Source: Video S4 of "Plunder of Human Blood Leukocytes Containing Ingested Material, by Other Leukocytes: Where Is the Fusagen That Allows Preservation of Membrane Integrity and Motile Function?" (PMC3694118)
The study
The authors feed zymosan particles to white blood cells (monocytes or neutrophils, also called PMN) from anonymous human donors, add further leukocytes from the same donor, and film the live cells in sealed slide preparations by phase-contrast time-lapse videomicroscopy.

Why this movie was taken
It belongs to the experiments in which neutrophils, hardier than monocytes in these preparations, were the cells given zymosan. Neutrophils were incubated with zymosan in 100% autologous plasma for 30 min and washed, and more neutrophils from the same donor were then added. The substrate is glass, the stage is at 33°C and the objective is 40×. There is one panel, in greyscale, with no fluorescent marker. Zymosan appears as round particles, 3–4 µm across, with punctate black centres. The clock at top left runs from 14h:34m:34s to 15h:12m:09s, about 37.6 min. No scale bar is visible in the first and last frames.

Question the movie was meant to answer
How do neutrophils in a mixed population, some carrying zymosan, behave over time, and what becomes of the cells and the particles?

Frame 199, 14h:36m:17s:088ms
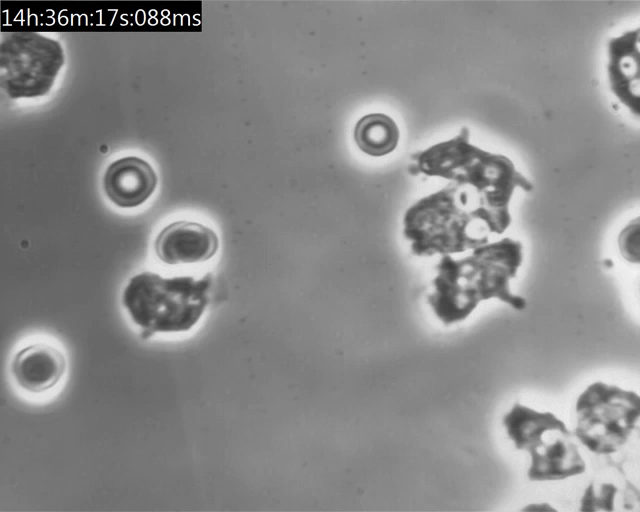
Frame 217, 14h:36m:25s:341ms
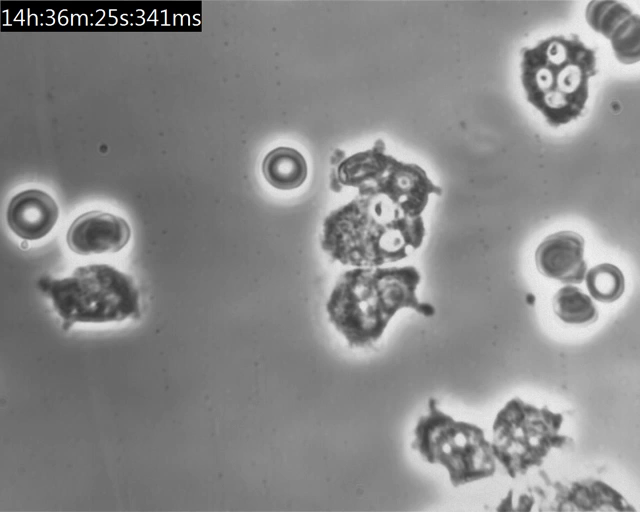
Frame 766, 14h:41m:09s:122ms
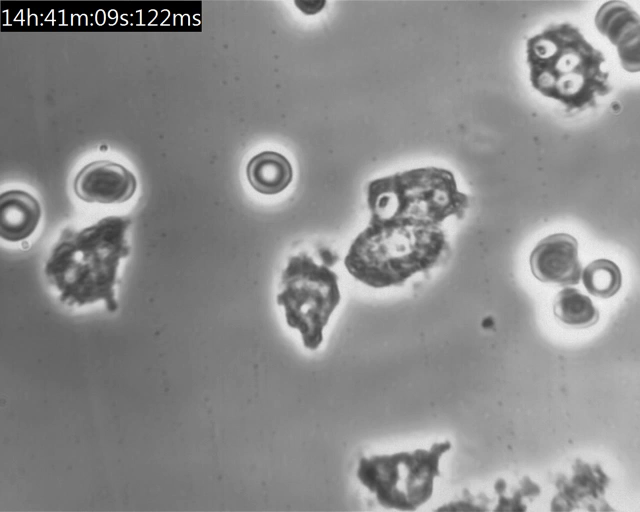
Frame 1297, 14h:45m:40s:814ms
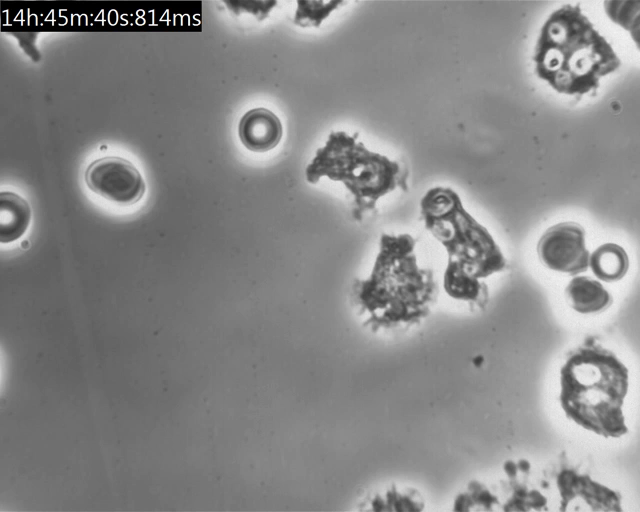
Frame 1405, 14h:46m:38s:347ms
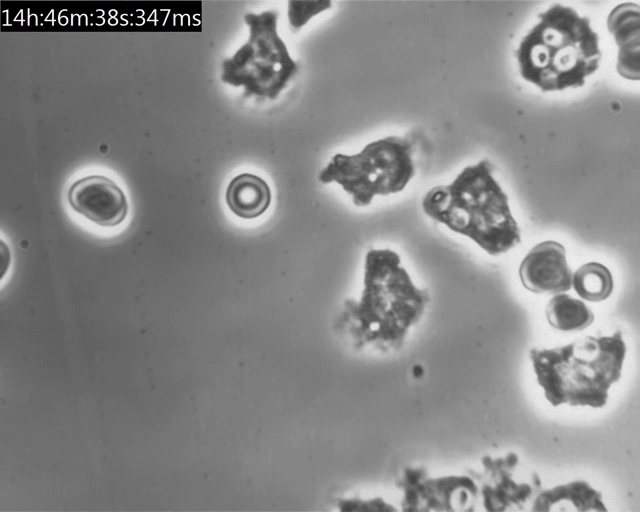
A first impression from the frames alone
Two zymosan particles pass one after the other from a living, motile neutrophil to a neighbour, leaving the donor empty. Seen: both particles begin inside the lower cell's outline. One lies in the upper cell by about 14:39:43. The other moves to the junction by 14:43:24 and leaves with the recipient by 14:44:55. The cells then part cleanly, with both particles in the recipient and none obvious in the donor. The donor keeps a dark, ruffling body for the rest of its visible time. Known: ingested zymosan is normally expected to stay in a phagosome until it is degraded or the cell dies. Inference: the particles were in unsealed pockets and pulled out, were expelled and caught, or were bitten off with donor membrane. The clean separation makes overlap a poor explanation.

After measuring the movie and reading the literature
White cell takes two particles from living neighbour
One human neutrophil settles on another and over ten minutes takes both of its yeast-wall particles, one after the other, and both cells crawl away; this is the result the paper filmed the movie to show.

What cannot be tested comes first: phase contrast in one plane does not show whether the particles were sealed inside the donor, or which membranes broke and healed. What can be seen is a handover.

A neutrophil holding two large zymosan particles (N2) is approached by one holding none of that size (N1). They touch at about 14:35:23. The upper particle, already at N2's margin, stays at the interface and is within N1's outline by about 14:39:20. The lower particle stays deep in N2 until about 14:43, reaches the margin facing N1, bridges the junction and is on N1's side at about 14:45. Then the cells part, and 2 of 2 particles leave with N1. In 0 of 32 frames at the two handovers is a particle free in the medium. Stage jumps and a defocused stretch fall outside these times.

The donor survives: it crawls 115 px in 7.4 min, about 112 px after subtracting the drift of a red-cell cluster. Contact alone is not enough, since a third neutrophil touches N2 and takes nothing. N1 later touches a second laden neutrophil, which goes from four particles to two. S5 repeats neutrophil-to-neutrophil transfer, and S3 shows it between monocytes. In S1 the monocyte donor is destroyed, so donor survival is not general. The authors chose these movies, and report 7 of 10 negative neutrophil experiments in decomplemented serum.

Several measurements did not help. Donor area was too noisy to show or exclude loss of cytoplasm, the automatic bright-patch count did not prove the donor empty, and the first particle's brightness fell minutes after entry, probably for optical reasons. Bite, withdrawal from an open pocket, and release with immediate re-uptake all remain possible, so the first reader's list is reasonable but undecided.

The finding is the paper's own result for this movie. Its text and Fig. 4 describe the same cells, the same two particles and the survival of all three neutrophils, and Fig. 6 raises the membrane question. Related transfers are known from live neutrophils to macrophages and between macrophages. The movie adds to the text only the separate times of the two particles and the second one's shift to the junction, in one cell pair.

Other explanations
Overlap in projection (0.02): against, both particles go with N1 when the cells part (2 of 2).
Particles only held on N2's surface or in open cups (about 0.2 for P1, 0.1 for P2): for, no quench or 3D and P1 is marginal; against, both sit in dark cytoplasm and P2 stays deep to frame 961. This would change the interpretation, not the handover.
Donor lysis (0.02): against, N2 crawls about 112 px afterwards.
Drop-off into medium, then pick-up (0.03): against, 0 of 32 frames show a free particle; known for neutrophils in zebrafish.
Mistaken identity at stage jumps (0.01): against, jumps fall outside the transfers.

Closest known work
PMC3694118 (opened, source): same event, same cells; nothing new is left except the separate timing of the two particles.
PMC6746390 (opened, passages): live neutrophils pass conidia, zymosan and beta-glucan beads to macrophages by tethered contact with phagosome transfer, in zebrafish; zymosan also in mouse cells in vitro. Differs: macrophage recipient; its neutrophil-to-neutrophil cases were drop-off and re-uptake.
PMC1976318 (opened, passages), 2007: lateral transfer of live Cryptococcus between macrophages, human cells included; it predates the source paper's 'first example' in nucleated cells.
PMC4786427 (opened, passages): bacteria, and beads at a lower rate, pass between macrophages with donor membrane protein; authors think some bead uptake was from the medium.
PMC1988836, PMC9302974, PMC6499538, PMC12043706: abstracts only.

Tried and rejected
Donor area as a test of cytoplasm loss: too noisy. First segmentation merged cells and halos. Particle brightness as a handover marker: falls minutes late, probably optical. Automatic bright-patch count for an empty donor: confounded by granules. Template tracks for drift that were updated each frame or lost their target. Searches found no other paper on direct neutrophil-to-neutrophil zymosan transfer, open-access titles and abstracts only.

